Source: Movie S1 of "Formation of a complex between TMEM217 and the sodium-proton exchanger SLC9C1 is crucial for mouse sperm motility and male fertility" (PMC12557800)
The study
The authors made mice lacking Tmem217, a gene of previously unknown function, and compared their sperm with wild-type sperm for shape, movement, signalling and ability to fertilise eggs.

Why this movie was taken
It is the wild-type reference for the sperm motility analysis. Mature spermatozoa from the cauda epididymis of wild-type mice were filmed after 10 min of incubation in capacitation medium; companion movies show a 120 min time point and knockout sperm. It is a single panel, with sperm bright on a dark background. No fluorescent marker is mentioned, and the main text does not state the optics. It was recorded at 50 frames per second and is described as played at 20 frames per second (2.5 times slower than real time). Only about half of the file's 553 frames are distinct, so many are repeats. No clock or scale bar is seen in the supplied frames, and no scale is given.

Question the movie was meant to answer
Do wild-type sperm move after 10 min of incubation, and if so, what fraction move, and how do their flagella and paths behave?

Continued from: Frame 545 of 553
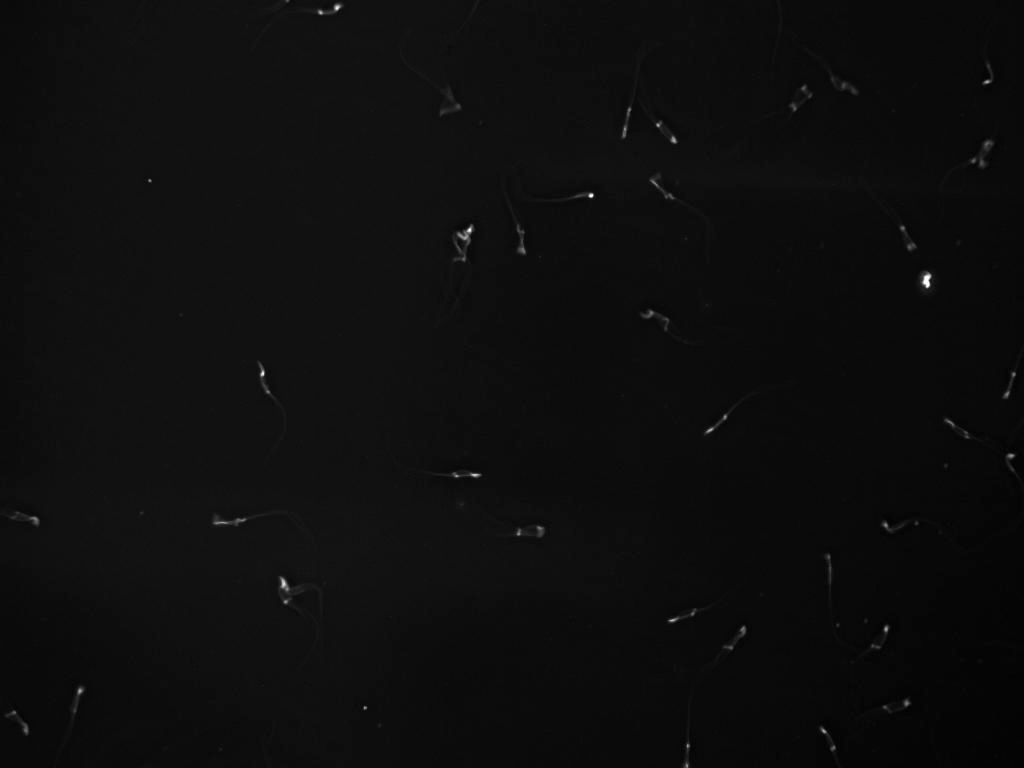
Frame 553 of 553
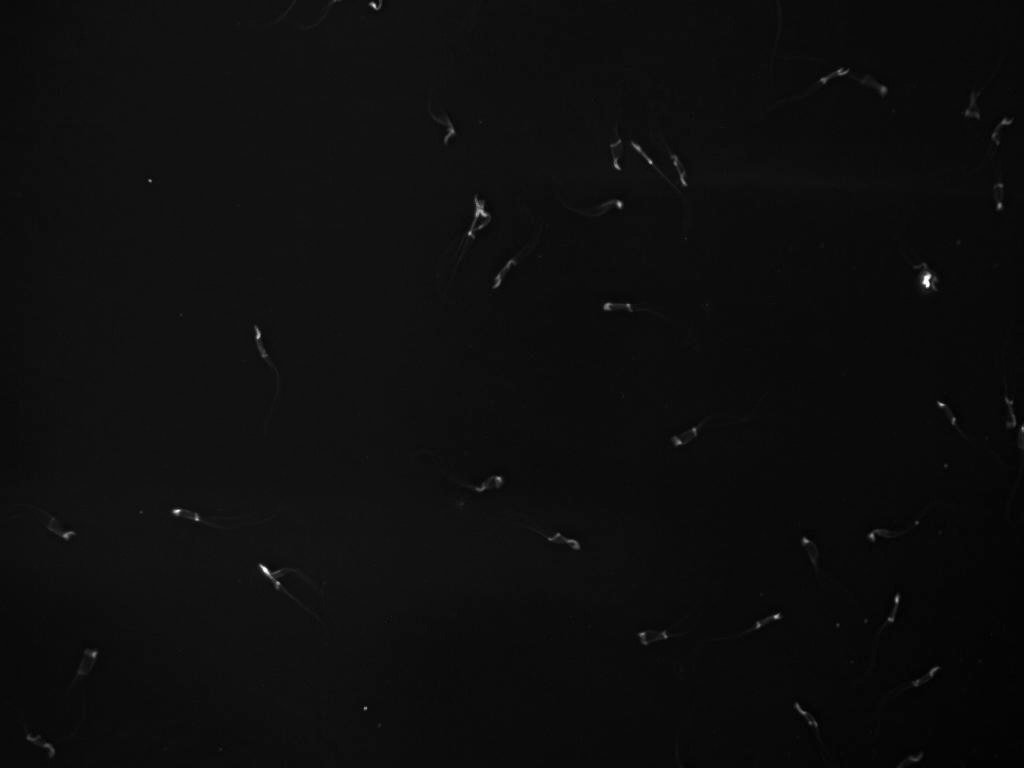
The wild-type sperm keep swimming through the last frames, and a three-cell encounter shows how quickly single cells clear one another. Near the top centre, one sperm swims up and left between two descending cells and overlaps one of them. All three then continue on their own courses with midpieces still bending. Over the same interval, the second two-tailed figure at lower left keeps its heads together while its tails splay. That again favours attachment over a chance overlap. It covers about two-thirds of a typical sperm's distance and half that of the fast leftward sperm nearby, more slowly than the first joined group, which is nearer the usual pace.

The slow sperm beside that first group now covers roughly 70% of a leftward neighbour's distance as its midpiece goes from straight to hooked. My 40% therefore probably overstated any fixed defect; its progress seems to vary between strokes.

At the right, a descending sperm reaches the immobile particle; the outcome is not seen. The filament remains still, and no strong hyperactivation is evident.

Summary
Mature wild-type sperm swim because axonemal dyneins, fuelled by ATP, slide microtubule doublets; restrained sliding becomes bends that travel along the flagellum and push the head forward. From other work, bicarbonate-stimulated cAMP signalling speeds the beat within seconds, well before the later signs of capacitation [PMC4298566]; this movie shows only the mechanical output.

All 553 frames are distinct, so at 50 frames per second the record spans about 11 s. Roughly thirty to forty cells are in view at any time. By frame 15 nearly all are advancing head-first on independent headings, and they continue to frame 553 while suspended specks stay put. Midpieces alternate between straight, hooked and fanned. Swimmers meet and usually separate without stalling, notably in the crowds at frames 261 and 401–475. A folded cell lags from frame 1 until it leaves at about frame 375. One apparently joined group turns by frames 77 and 191 and leaves at about 200; a second leaves at the left edge by about 57; another advances from about 380 to the end. Near the upper-left edge a sperm circles. Strong hyperactivation is not evident.

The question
Yes: wild-type sperm move after 10 min, and frames 1–47 show this clearly. Nearly all identifiable cells are motile, roughly 95% or more. The only possible immotile sperm is the still filament at the upper edge, which may be debris. Later frames are a poorer basis for the fraction, because only swimmers enter the field.

Flagella bend repeatedly and most paths are close to straight once the side-to-side swing is averaged out; speeds vary by about twofold. In the companion wild-type movie at 120 min, paths are slower and more winding, as expected of hyperactivation, which supports its absence here. In the companion knockout movie at 10 min almost no cell travels, so the wild-type movement depends on TMEM217 or on something lost with it; the movies do not show how. Speed in micrometres is unavailable without a scale, and beat frequency is not resolved because a midpiece often sweeps its whole width within one exposure.

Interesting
First, several figures keep their heads together while their tails loop and splay (frames 1–191, 1–48 at the left edge, 380–553, and 489–553 at lower left), suggesting attached sperm with flagella that are not locked in phase. The three measured for brightness are two to three times as bright as single sperm, and the largest two at times show three tails, so the number of cells is uncertain. The two largest swim at nearly the typical pace, so joining costs little speed. Higher-resolution imaging with head and membrane labels could confirm attachment and count the cells.

Second, the curled cell is folded back where the midpiece meets the principal piece. The fold leads as it swims and keeps the same shape, while the principal piece still beats; it covers about a third to a half of typical distances. This is a fixed fold rather than an asymmetric beat. In other work, such angulation follows swelling when sperm fail to regulate their volume [PMC6066314], but the cause here is not shown. Mild detergent, to see whether the fold opens, would test this.

Third, a sperm traces the same clockwise U-turn four times at the upper-left edge (frames 52–105, 124–184, 202–265 and 296–349), probably one cell circling every 1.5–2 s because its bends are stronger on one side. It leaves view each time, so its identity is inferred. A wider field and waveform tracing would settle this.

Fourth, the first joined group turned near passing sperm at frames 77 and 191 but not at 141. Contact or local flow might steer sperm, but my confidence is low. Three-dimensional tracking at different densities could compare turning near and away from neighbours.

